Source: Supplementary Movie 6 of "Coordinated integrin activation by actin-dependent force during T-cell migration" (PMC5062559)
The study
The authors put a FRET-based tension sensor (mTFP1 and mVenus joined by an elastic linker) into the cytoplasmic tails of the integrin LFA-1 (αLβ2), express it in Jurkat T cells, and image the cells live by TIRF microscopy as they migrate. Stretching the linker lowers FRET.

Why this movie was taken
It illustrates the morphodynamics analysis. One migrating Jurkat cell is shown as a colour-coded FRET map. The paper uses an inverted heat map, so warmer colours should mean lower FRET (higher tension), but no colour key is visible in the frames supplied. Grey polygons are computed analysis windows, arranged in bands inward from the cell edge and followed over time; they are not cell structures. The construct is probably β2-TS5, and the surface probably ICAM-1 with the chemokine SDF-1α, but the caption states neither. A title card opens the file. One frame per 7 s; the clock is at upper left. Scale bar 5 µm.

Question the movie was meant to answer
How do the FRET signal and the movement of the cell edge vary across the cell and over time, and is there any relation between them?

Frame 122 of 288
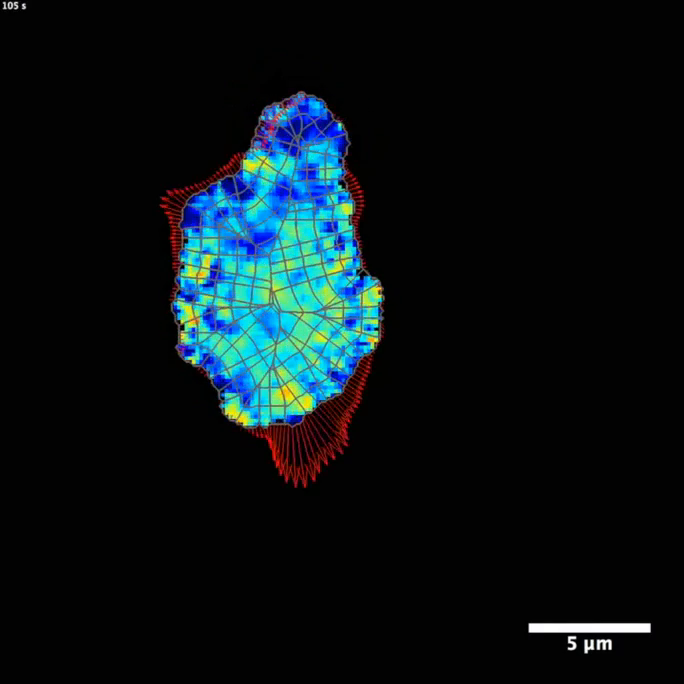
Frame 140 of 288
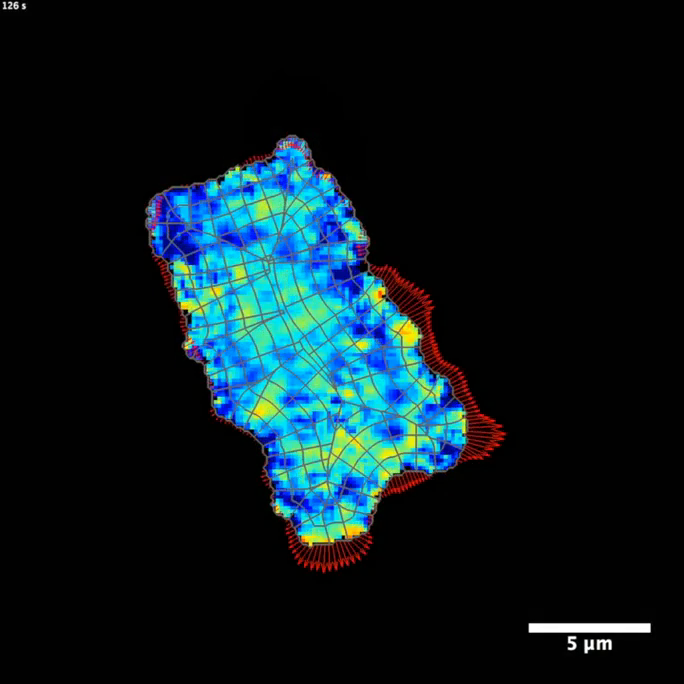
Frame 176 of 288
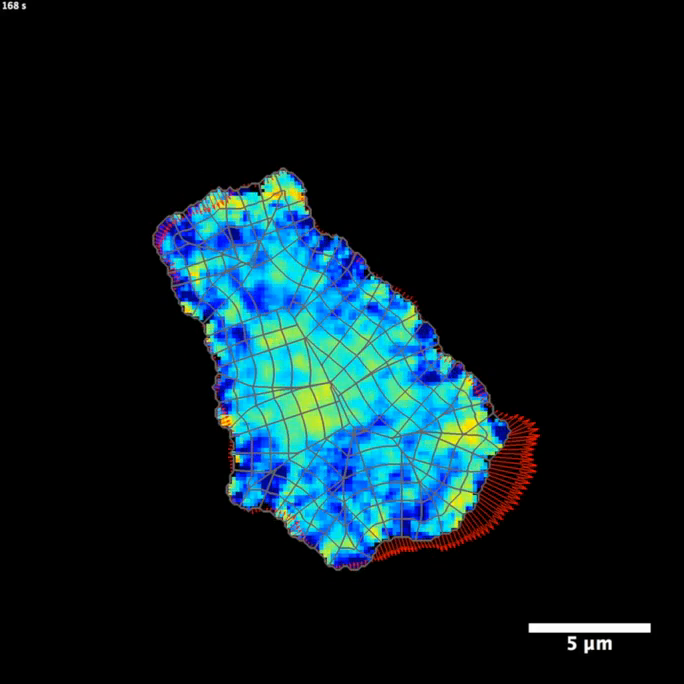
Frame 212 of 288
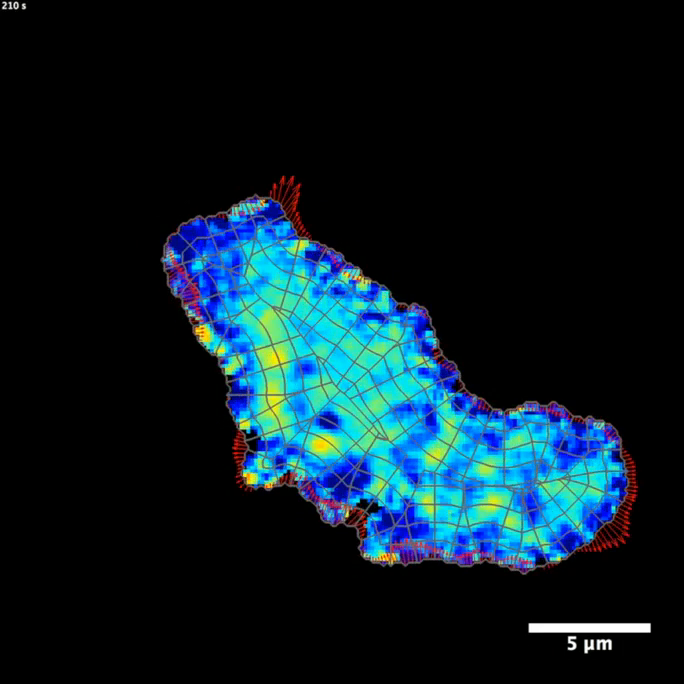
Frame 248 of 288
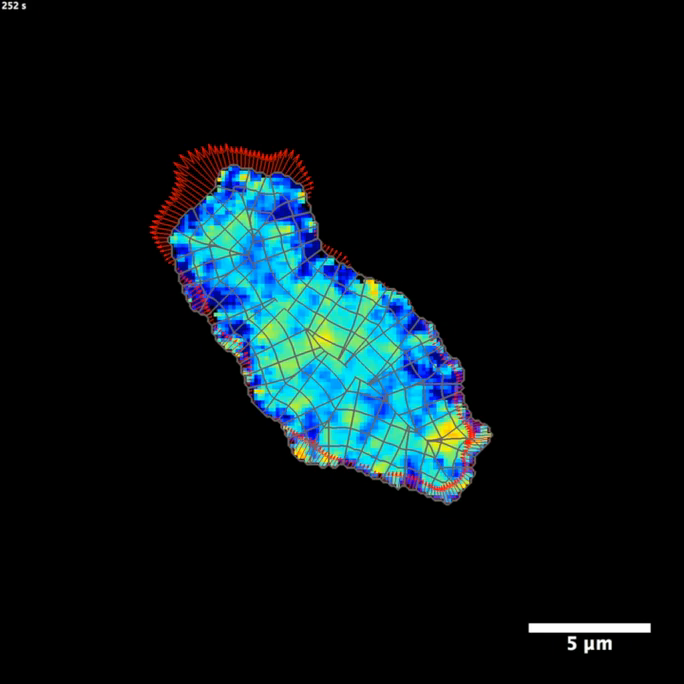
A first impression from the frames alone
A high-FRET corner stays in place for about two minutes and then lies at the restarted front. Seen: the cell marks a small outward step on the shoulder of end A at 105 s and has a corner there at 112 s. From about 126 to 245 s that corner stays within roughly 1 µm, while the rest of the cell extends, bends and withdraws a lobe of about 5 µm. Much of this time, most clearly at 203–245 s, the corner holds a compact high-FRET patch about 1–2 µm across. Broad protrusion then restarts beside it at 245–252 s. If warmer means lower FRET, the most stationary attachment site shows little apparent LFA-1 load. Inference: the cell may be held there by many lightly loaded integrins, by integrins uncoupled from flowing actin, or by non-integrin adhesion, so that the site acts as a reserve front. The notes call this end a narrow remnant that kept its hold, but do not say that its steadiest point is also persistently high-FRET.

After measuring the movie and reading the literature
Still blue corner may be an imaging bias
In one crawling T cell a corner stays put and looks blue for about two minutes, but that spot in the image was already blue before the corner formed, and 7 of 8 other cells, including both controls whose sensor should carry no force, are also bluer on that side, so the colour cannot be read as a lightly loaded anchor.

What could not be tested comes first. Raw donor and FRET channels, flat fields and a rotated cell are not available, so no cause of the blue colour can be proved; the restart of a front beside the corner is one event in one cell.

The shape part is sound. A shoulder on one end becomes a corner near 112 s and keeps its place to within roughly a micrometre until about 245 s while the other end extends, bends and withdraws. A dark-blue patch sits in it, fluctuating at first and strongest at 203-231 s, map position 0.02-0.06 against 0.24-0.30 for the other edge. Broad protrusion then restarts beside it.

The step from that patch to a lightly loaded anchor does not hold. The corner is not uniquely still: 26% of other edge points moved no more, and they have ordinary colour. The blue also predates the corner. The same spot is bluer than same-facing edge in 11 of 11 readings before 100 s and 35 of 37 overall. At 0 s, different cell margin about to withdraw lay there and was navy. That is the only clearly separate occupation; the readings from 63 s could belong to one continuing contact.

Other cells show a related bias. The upper-left is bluer than the cell mean in 7 of 8, including 2 of 2 TS8 controls, which should bear no force. It is the bluest corner in only 5 of 8, weak in two, and absent in one TS5 cell. The direction also varies: up in this cell, left in the controls. The bias is at most a third of the patch contrast, and away from the corner it is weak in 126-245 s. So it weakens the colour as evidence without fully explaining the patch.

The patch is clipped at the floor of the map. By the paper's calibration zero force is a ratio near 1.28, and its ratio keys put navy near 2. If that key applies, low tension alone cannot give this colour.

I put a display or imaging side bias at about 50%, dim-edge ratio error (PMC8418531) at 12%, a substrate-fixed cause at 15%, and truly unloaded LFA-1 at about 10%. The first two are artefacts, hence the label.

The source paper appears to print this corner in Fig. 7b without comment, and Fig. 7d shows quiet rear windows with higher FRET. Low LFA-1 adhesiveness at T-cell rears is already reported (PMC8058417). What remains new is a caution about reading this spot, not a finding about cells.

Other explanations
1. Substrate-fixed cause (fluorescent residue, local ICAM-1 difference, or a contact that never fully detached): about 15%. For: blue at the same spot at 0 s and on re-occupation; still 0.16-0.23 v about 0.28 when 0.9 µm deep at 259-287 s. Against: side bias in other cells. Position data cannot separate this from an optical bias.
2. Dim, thin-edge ratio error alone: about 12%. For: weak-signal division creates false edge gradients (PMC8418531). Against: edges of the same facing and depth are less blue in 35 of 37 times. Intensity not available.
3. Unloaded or uncoupled LFA-1 at a persistent contact (first reader): about 10%. For: patch contrast exceeds the average bias, is strongest while the corner is pinned and fades at restart. Against: equally still edges are not blue (26% of points, 0.277), the blue predates the corner, force-free controls share the side bias.
4. Crowded integrins with intermolecular FRET: about 6%. For: could exceed the zero-force ratio. No density channel, untested.
Unresolved mixture: about 7%.
Reserve front: 1 of 1 event, no chance comparison; the same end had already been the front at 42-84 s.

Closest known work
Nearest: PMC5062559 (source, opened). Same sensor and apparently same cell; prints the corner and plots quiet rear windows with higher FRET. Left as new: only that the blue spot is fixed in the image before the corner exists and that controls are bluer on that side, both cautions rather than biology.
PMC8418531 (passages opened): weak signal and background subtraction give false ratio gradients at cell edges. Same class of problem; it concerns edge depth, not an image side.
PMC8058417 (passages opened): LFA-1 bead attachment 5% at T-cell rear v 32% at front. Fits low rear engagement; no tension or front restart.
PMC5725580, PMC2994845: seen in search listings only, not opened.

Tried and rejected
Splicing: none, uniform 6-fold hold. Stillness predicts high FRET: weak in the direction proposed (rho 0.21 pooled; per-frame median 0.16, 0.10 without the corner; sign varies), and warm fast edges may carry red-arrow tint. Channel offset: bias fades by 1.3-2 µm depth but is unstable in time, not proven. First control run crashed, second returned nothing; a check completed, with the all-grid correlation undefined, so only the away-from-corner value is used. Not run: patch-sized contrast in control cells on a common scale. Movies 2 and 5 carry no FRET map and were not opened.

